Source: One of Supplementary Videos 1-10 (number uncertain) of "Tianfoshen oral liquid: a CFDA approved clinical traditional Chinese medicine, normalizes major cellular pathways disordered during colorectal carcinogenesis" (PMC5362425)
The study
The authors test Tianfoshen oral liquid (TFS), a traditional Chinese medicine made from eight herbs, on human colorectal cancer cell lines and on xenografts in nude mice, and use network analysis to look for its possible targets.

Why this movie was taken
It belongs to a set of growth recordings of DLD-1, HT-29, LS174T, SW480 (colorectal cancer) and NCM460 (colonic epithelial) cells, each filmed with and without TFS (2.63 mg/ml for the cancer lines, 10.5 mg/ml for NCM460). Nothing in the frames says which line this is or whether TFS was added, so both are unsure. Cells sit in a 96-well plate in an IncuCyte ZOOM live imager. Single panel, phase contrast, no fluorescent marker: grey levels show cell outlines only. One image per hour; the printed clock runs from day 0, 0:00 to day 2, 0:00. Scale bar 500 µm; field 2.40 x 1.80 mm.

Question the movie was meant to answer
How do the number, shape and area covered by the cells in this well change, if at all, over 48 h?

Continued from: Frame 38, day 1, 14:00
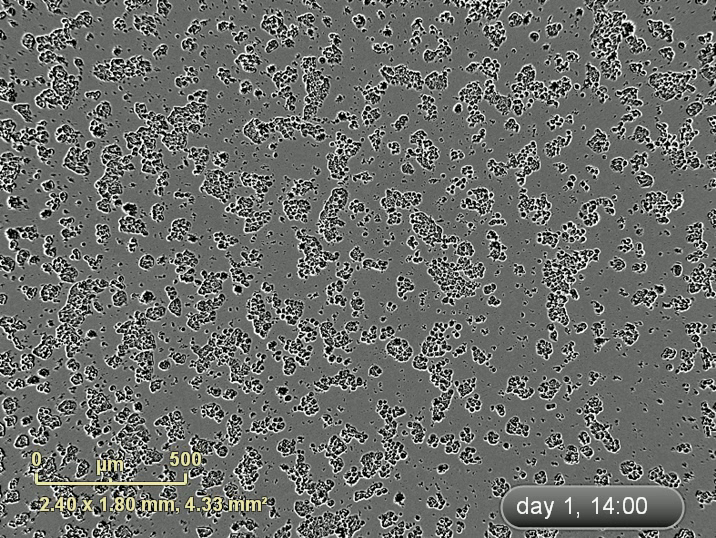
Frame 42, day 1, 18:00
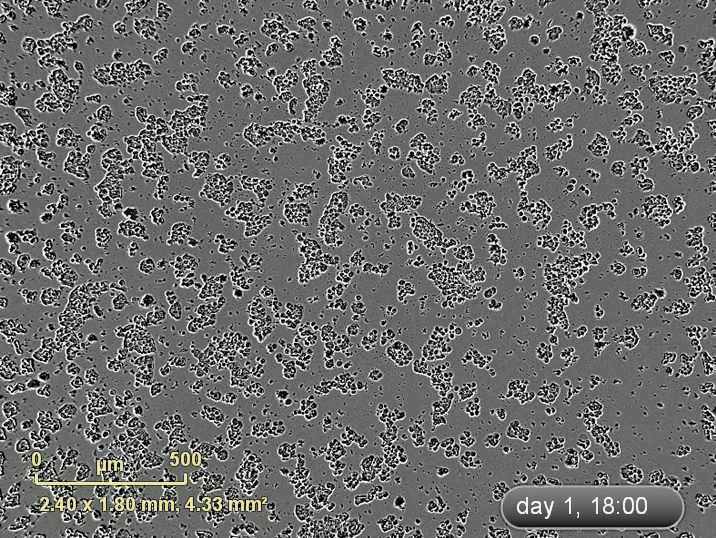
The cells stay cobbled and attached through another four hours, with no broad respreading or detachment; covered area rises by about 1-2%, continuing its slow climb once small shifts shared by the whole field are set aside. The diamond-shaped group in the lower left still touches the short chain above its tip without absorbing it, so contact has lasted several hours without visible merging.

The island between the long hooked island and the lobed one keeps a boundary between its upper and lower parts that looks slightly sharper by 18:00. Its cells may be pulling apart along that line under cortical tension, but the parts have not moved away from each other and the difference is close to flicker. Beside the hooked island, a single elongated cell turns darker and more compact, as a cell might when condensing in death or rounding to divide. Other dark bodies stay beside the same neighbours, and free particles stay level. At 42 h slow expansion still fits slow division, hidden turnover or some attached clusters dying, and does not reveal treatment.

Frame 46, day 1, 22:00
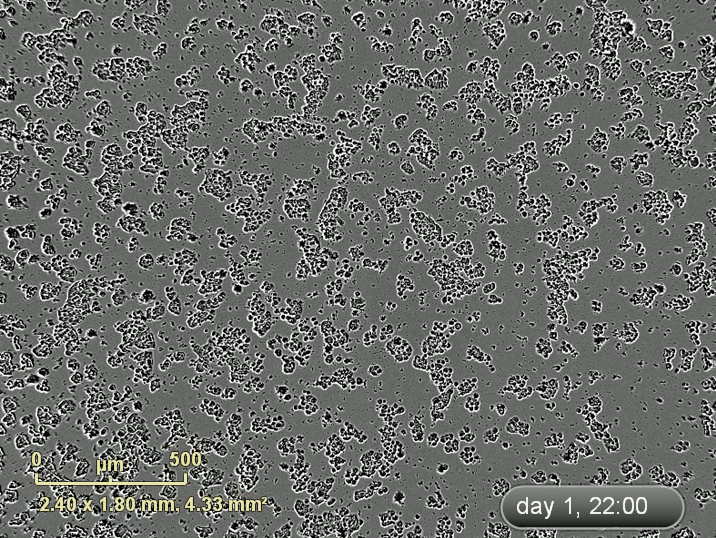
The cells remain cobbled and attached for another four hours, with no broad respreading or detachment, while covered area rises by about 2% once the small shifts shared by the whole field are set aside. In the lower left, the island with the sharp internal boundary keeps that line throughout, but its upper and lower parts do not move apart, so adhesion across the boundary, or to the plastic on either side, probably still holds them. The diamond-shaped group keeps its contact with the chain above without absorbing it.

The single cell beside the hooked island, dark and compact until about 20:00, is by 22:00 a little group of small knobs. That could be a cell dividing into daughters, or an apoptotic cell breaking into fragments; its dark, condensed look and the uneven knobs do not decide between them. Either way, individual cells are still changing within an outwardly still population. Other dark bodies stay beside the same clusters and free particles stay level. At 46 h covered area stands about 30% above its start, so growth is slow rather than absent, and outlines cannot show whether TFS slowed it.

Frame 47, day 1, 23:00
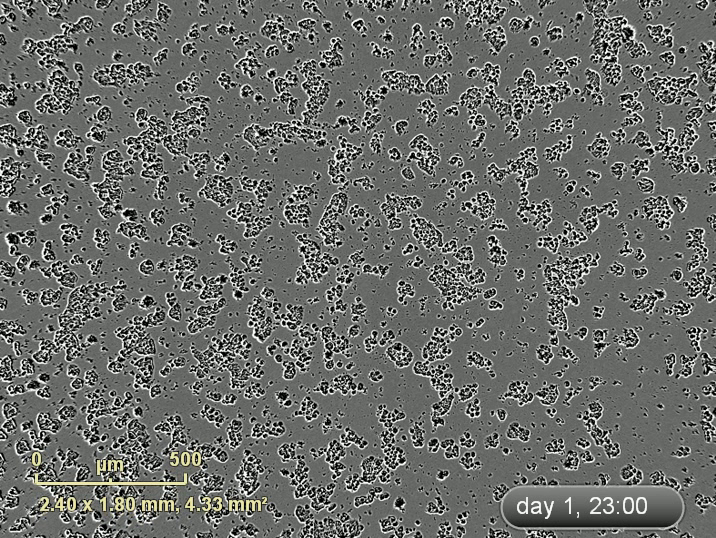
The cells show no clear change over this hour: they stay cobbled and attached within their clusters, with no visible respreading, detachment or gain in covered area once a slight shift shared by the whole field is set aside. In the lower left, the diamond-shaped group still touches the chain at its tip without absorbing it. The island beside it keeps the sharp line between its upper and lower parts, with no clear widening, so residual adhesion probably still holds both in place.

Such stable outlines argue against active migration or strong protrusion, but they do not show that the cells are alive, since dead or dying clumps that remain stuck would look equally still. Dark bodies stay beside the same neighbours and free particles stay level. A single hour is too short to register the slow expansion seen over the recording, so at 47 h slow growth, hidden turnover and partial death in place all remain open, and whether TFS is present is still unknown.

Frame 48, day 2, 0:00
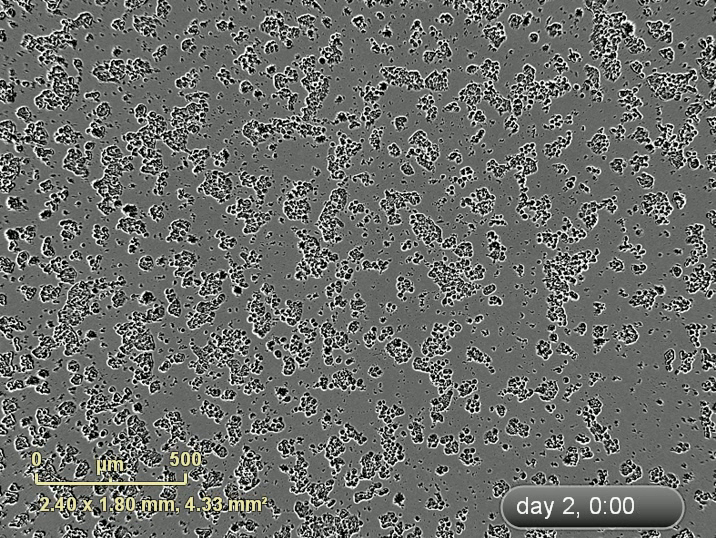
The cells end the recording as they have been for most of it, cobbled and still attached in clusters. The last hour brings no clear respreading, detachment or gain in covered area. In the lower left, the island with the sharp internal line keeps both parts in place, and dark bodies stay beside the same neighbours.

Over 48 h, then, shape changed strongly and area modestly. The cells first merged and smoothed their clusters, then from about 7:00 became distinct within them. Slow gains added up to about 30% more covered surface, from roughly 36% to 46% of the field with bright rims included. A similar-looking well of this study doubled its cover in the same time and also became cobbled, so weak expansion, not cobbling, is what sets this well apart. Free particles rose about two and a half times and dark bodies from about three to eighteen, which points to some cell death. Stress from TFS that slows growth and kills a minority of cells would fit, as would a poorly growing untreated culture. Without a marker of viability or division, slow division, turnover and death in place cannot be separated.

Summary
These colonic epithelial cells live as islands: integrins hold them to the plastic, cadherin junctions hold them together, and cortical actomyosin rounds them up (known from other epithelia; none is visible here). From 0:00 to about 6:00, neighbouring groups touched, fused and smoothed. From about 7:00 individual cells stood out inside their islands, giving cobbled outlines by 11:00 that lasted to 48 h, while most clusters kept their places to within a few micrometres.

Under this stillness ran slow gain and slow loss. Covered area crept up throughout. Joining continued: three groups in the upper left-centre, separate at 0:00, lie in one row by about 24 h and form a bar later, and on day 1 at 3:00 two clusters right of centre became linked by a bridge that stayed narrow to the end. Free particles rose about two and a half times, mostly in the first 24 h, and dark compact bodies, a few of them present at 0:00, rose from about three to eighteen, so some cells probably died.

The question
The movie answers this in part. Shape changes clearly: smooth or lumpy islands at 0:00 are cobbled by 11:00 and remain so. Covered area, compared over the part of the field always in view and counting bright rims, rises slowly from about 36% at 0:00 to 40% at day 1, 0:00 and 46% at day 2, 0:00, a gain of about 30% with no plateau at 24 h. Cell number is unresolved: more distinct knobs appear, but division, rounding that reveals existing cells, and blebbing could all produce them.

Another well of the study whose cells start at the same density and look alike goes from about 34% to 72% cover, and its islands also become cobbled in the first day. Weak expansion and more particles and dark bodies, not cobbling, therefore set this well apart. If the files follow the order of the video list, the two are HT-29 without and with TFS, and this is the treated one. That is probable, but not shown in the frames, and one pair of wells cannot prove a drug effect.

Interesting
First, small groups that start fairly smooth become clusters of several knobs, here without spreading much, in the other well on the way to sheets. Division with daughters kept together is thus a serious explanation, beside loss of junctional contact and apoptotic blebbing. The change is clear, the cause uncertain. A nuclear reporter with a caspase-3/7 dye would separate these.

Second, dark bodies keep accumulating while clusters stay put and cover rises. This may mean low-level death outpaced by slow division, though precipitate from a herbal extract, if added, could supply particles. I am fairly sure of the increase and unsure of its source. A cell-free well with TFS, plus a membrane-impermeant DNA dye, would test it.

Third, early contacts widen into smooth islands within hours, but later ones, such as the bridge formed on day 1, stay narrow. Cells may have lost contractility or junction strength, or may simply be too few to fill the gap; confidence is low to moderate. E-cadherin and myosin imaging, with ROCK inhibition to see whether contacts still widen or cells respread, would test this.

